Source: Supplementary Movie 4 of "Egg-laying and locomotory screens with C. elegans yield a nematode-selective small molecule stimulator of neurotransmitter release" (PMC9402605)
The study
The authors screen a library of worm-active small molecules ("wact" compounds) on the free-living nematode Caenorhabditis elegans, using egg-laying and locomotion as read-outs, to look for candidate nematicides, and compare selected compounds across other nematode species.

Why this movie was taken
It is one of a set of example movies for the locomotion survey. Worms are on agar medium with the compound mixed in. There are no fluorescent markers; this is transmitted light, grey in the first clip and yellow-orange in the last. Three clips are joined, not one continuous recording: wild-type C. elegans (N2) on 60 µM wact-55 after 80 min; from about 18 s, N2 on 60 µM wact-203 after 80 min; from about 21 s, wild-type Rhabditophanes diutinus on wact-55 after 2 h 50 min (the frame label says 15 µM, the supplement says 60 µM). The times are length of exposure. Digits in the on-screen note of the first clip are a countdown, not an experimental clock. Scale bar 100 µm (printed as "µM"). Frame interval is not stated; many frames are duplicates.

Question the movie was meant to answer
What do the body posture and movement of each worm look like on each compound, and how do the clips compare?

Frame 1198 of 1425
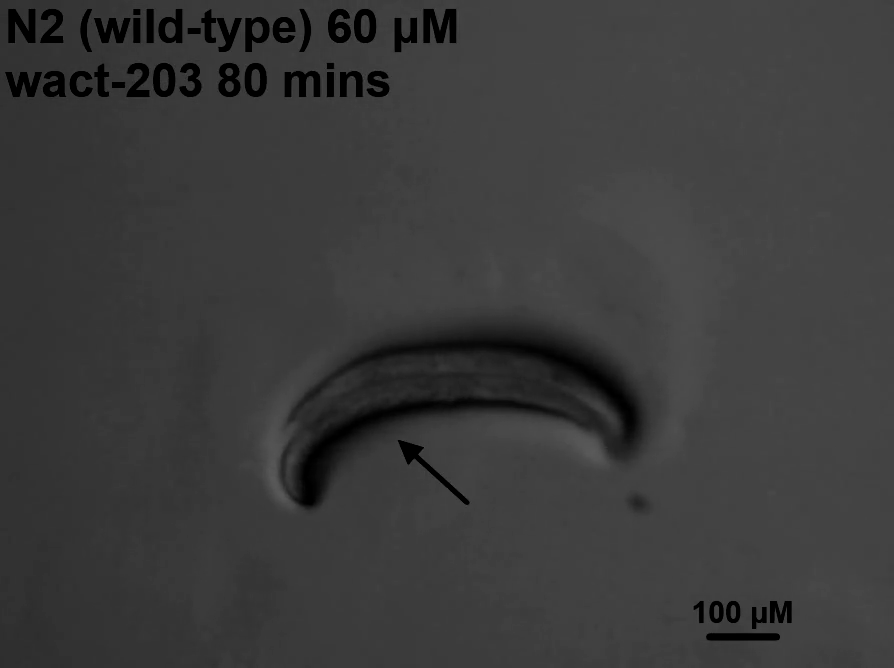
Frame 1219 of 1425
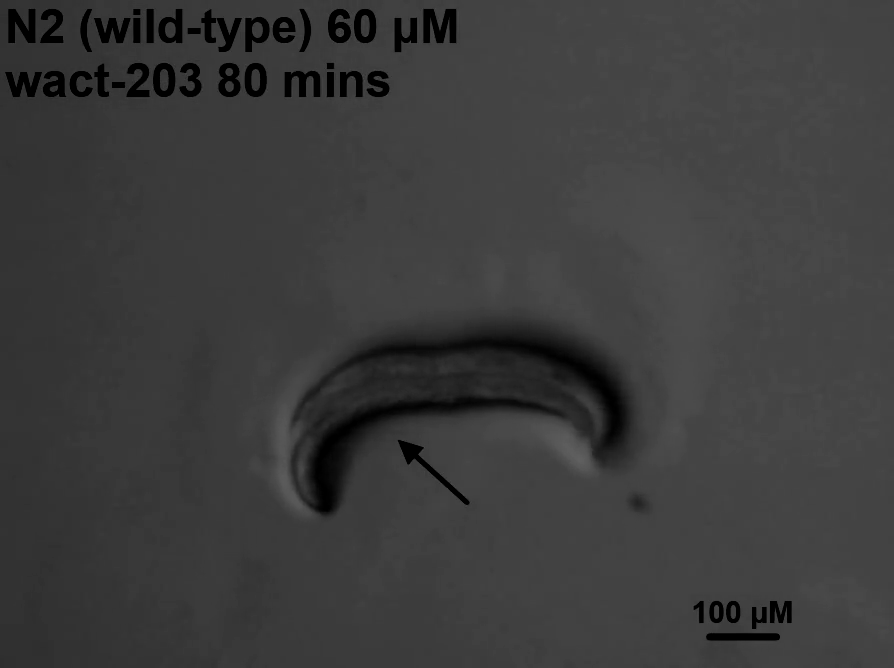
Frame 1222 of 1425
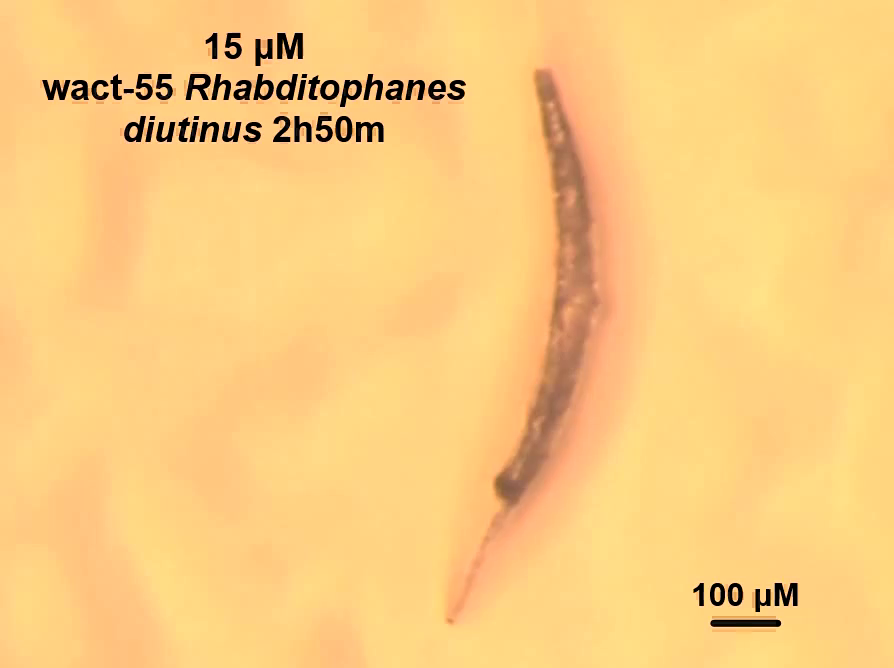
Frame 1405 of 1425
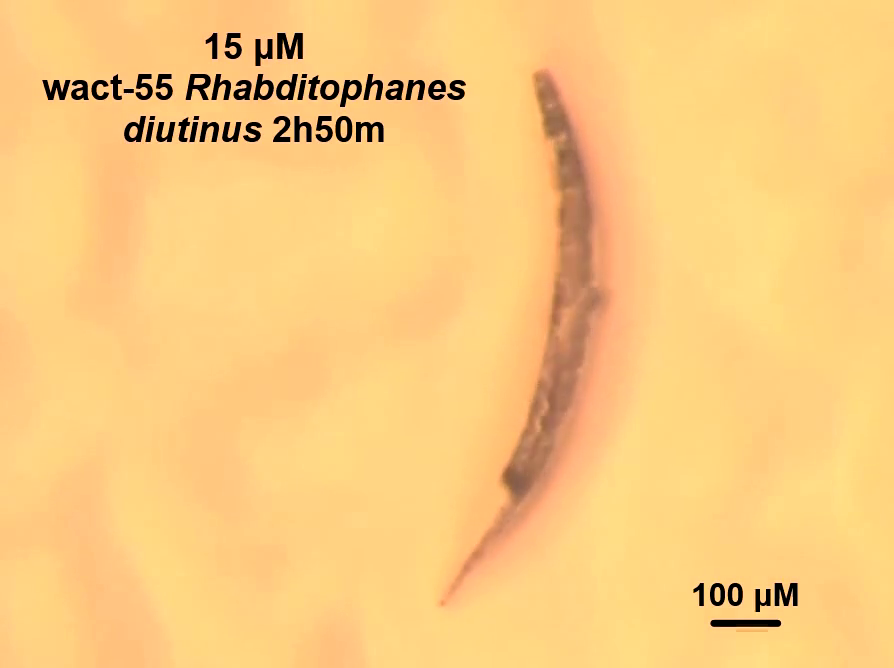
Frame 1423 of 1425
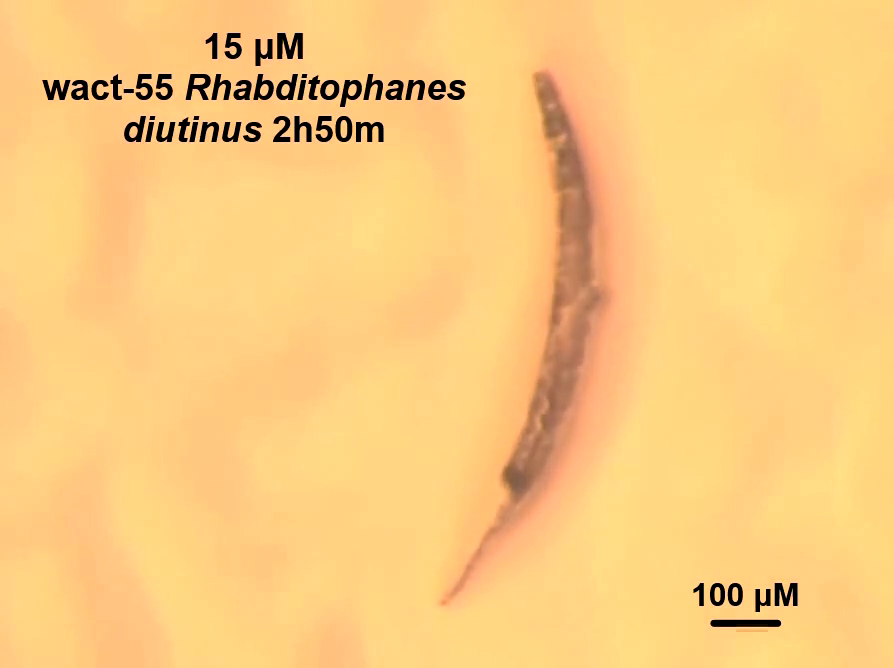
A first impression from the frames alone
The trunk rolls about half a turn and back inside an almost unchanged arch, briefly turning a dorsal bend into a ventral one. Seen: the bump sits on the convex edge (1222-1341), is absent from that edge while a clear strip lies along the concave side (1382), and is back on the convex edge by 1405; the earlier notes saw it in profile on the concave edge in between. The outline barely changes. Inference: if muscle holds the arch, activity must pass around the quadrants as the body turns, so the bend stays fixed in space and not to the body. Otherwise the agar groove or surface film holds the shape and the worm spins within it like a flexible shaft. Either differs from simple paralysis or tonic contracture, which should carry the bend round with the body.

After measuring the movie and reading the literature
Drugged worm rolls over without changing its bend
In the one Rhabditophanes worm filmed on the nematicide candidate wact-55 (nementin-1), the body rolls about half a turn on its long axis and back once while keeping almost the same arched outline, much like the "flips" already described in moulting C. elegans larvae.

What cannot be tested comes first: there is no untreated R. diutinus, no second animal and no muscle imaging. This is one roll in one animal; neither drug causation nor muscle mechanism is shown.

The roll itself is real. A Rhabditophanes diutinus on wact-55 (nementin-1) lies in a shallow arch with a probable vulval bump on its outer edge. Around frames 1357-1369 the bump crosses the trunk and a clear strip comes into view along the inner edge. By 1393 the bump stands sharp on the inner, concave edge; by 1399-1405 it is back on the outer edge. Front, middle and rear trunk change together at 1369 and again at 1399. Frame 1399 resembles outgoing frame 1363, so the worm reversed rather than spinning once round, although it did not recover its exact starting view. Meanwhile the convex edge moved at most 7 pixels, about 10 um; a bend fixed to the body would have carried it up to 68 pixels. "Almost unchanged" is right, "unchanged" is not: the edge drifted up to 6 pixels beforehand, the arch deepened slightly, and the tail changed shape.

The first reader's reasoning is partly right. A contracture fixed to the body is excluded. But passing muscle activity round the quadrants and confinement by film or groove are not true alternatives. In moulting C. elegans larvae, 180-degree flips occur mostly from a single bend and are modelled as unequal shortening of neighbouring quadrants under planar confinement, with posture kept. Cholinergic SIA neurons supply the quadrants separately and can trigger flips, though rarely outside sleep. Nementin enhances cholinergic signalling. An active flip under confinement is thus the best reading; a trunk held by its groove and twisted from one end remains possible.

The source paper reports convulsions, shaking and motor EC50s; Figs 2, 3, 4 and 6 plot no roll, and no text on rolling was found. Yet its on-screen note in the first clip points out "circumferential rotation" of C. elegans on the same compound. There the trunk crest hardly moves while the head swings, but I could not confirm the angle. Movie 2, C. elegans on the same compound, gave no resolved half roll, which counts against a regular effect.

What is left is one clear example, in a different nematode under drug, of a movement already known and modelled. Playback speed is unknown, and the dose label (15 uM) disagrees with the supplement (60 uM). Untreated controls, roll counts and quadrant-resolved calcium imaging would decide whether nementin triggers flips.

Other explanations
1. Groove or film alone holds the trunk arch while head or tail muscle twists it like a flexible shaft: about 22%. For: tail shape changes across the roll; the C. elegans trunk crest stays put while its head swings. Against: front, middle and rear turn in the same sampled frames with no visible lag, though 3-frame sampling and unknown speed make this weak. Not excluded.
2. Contracture fixed to the body, carried round: under 3%. It predicts up to 68 px of edge movement; at most 7 seen.
3. Debris, egg, focus or codec artefact: about 2%. Bump, clear strip and trunk texture change together and the intermediate view recurs. That the bump is the vulva is probable, not proven, so dorsal/ventral naming is inferred.
4. As to cause, ordinary behaviour of this species without drug: cannot be assessed, no control.

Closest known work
Nearest: PMC4099128 (opened, passages). C. elegans larvae in lethargus rotate 180 degrees about the long axis, mostly from a single bend; in its example a flip was complete within 500 ms, and a muscle-rod model keeps posture during the flip. Same movement and same proposed mechanism, including flips occasionally in unc-32 L4 larvae outside lethargus and a suggestion that quadrant coupling may fail with damage or stress. Differs: undrugged larval C. elegans.
PMC5384828 (opened, passages): SIA sublateral neurons control flips. Differs: no drug, C. elegans only.
PMC9402605 (source, opened): author-labelled rotation in 1 C. elegans on the same compound.
PMC9049526 (opened, passages): unc-58 curvature and paralysis; no rotation in passages returned. Rolling of unc-58(gf) is remembered, not verified.
PMC7738172 (opened, passages): R. diutinus biology, no rolling in passages returned.
PMC2787625 (not opened, abstract): acr-2(gf) convulsions.
Left as new: one example in a drug-exposed R. diutinus with a landmark showing the bend change sides, and its reversal.

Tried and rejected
Green-threshold outline was contaminated by the pink halo; replaced by red mask and convex-edge gradient. "Total turn" from polynomial ends was unstable (32-55 degrees) and not used. Full 360-degree turn rejected: 1399 matches 1357/1363. Exact return to the starting angle rejected: 1405 against 1336 is poorly correlated. Body-fixed bend rejected by the 68 px prediction. Movie 2 texture correlation fell to 0.21 but mixes bending with roll, so not counted as a repeat. Literature searches on unc-58 rotation and drug-induced rolling gave no closer case.

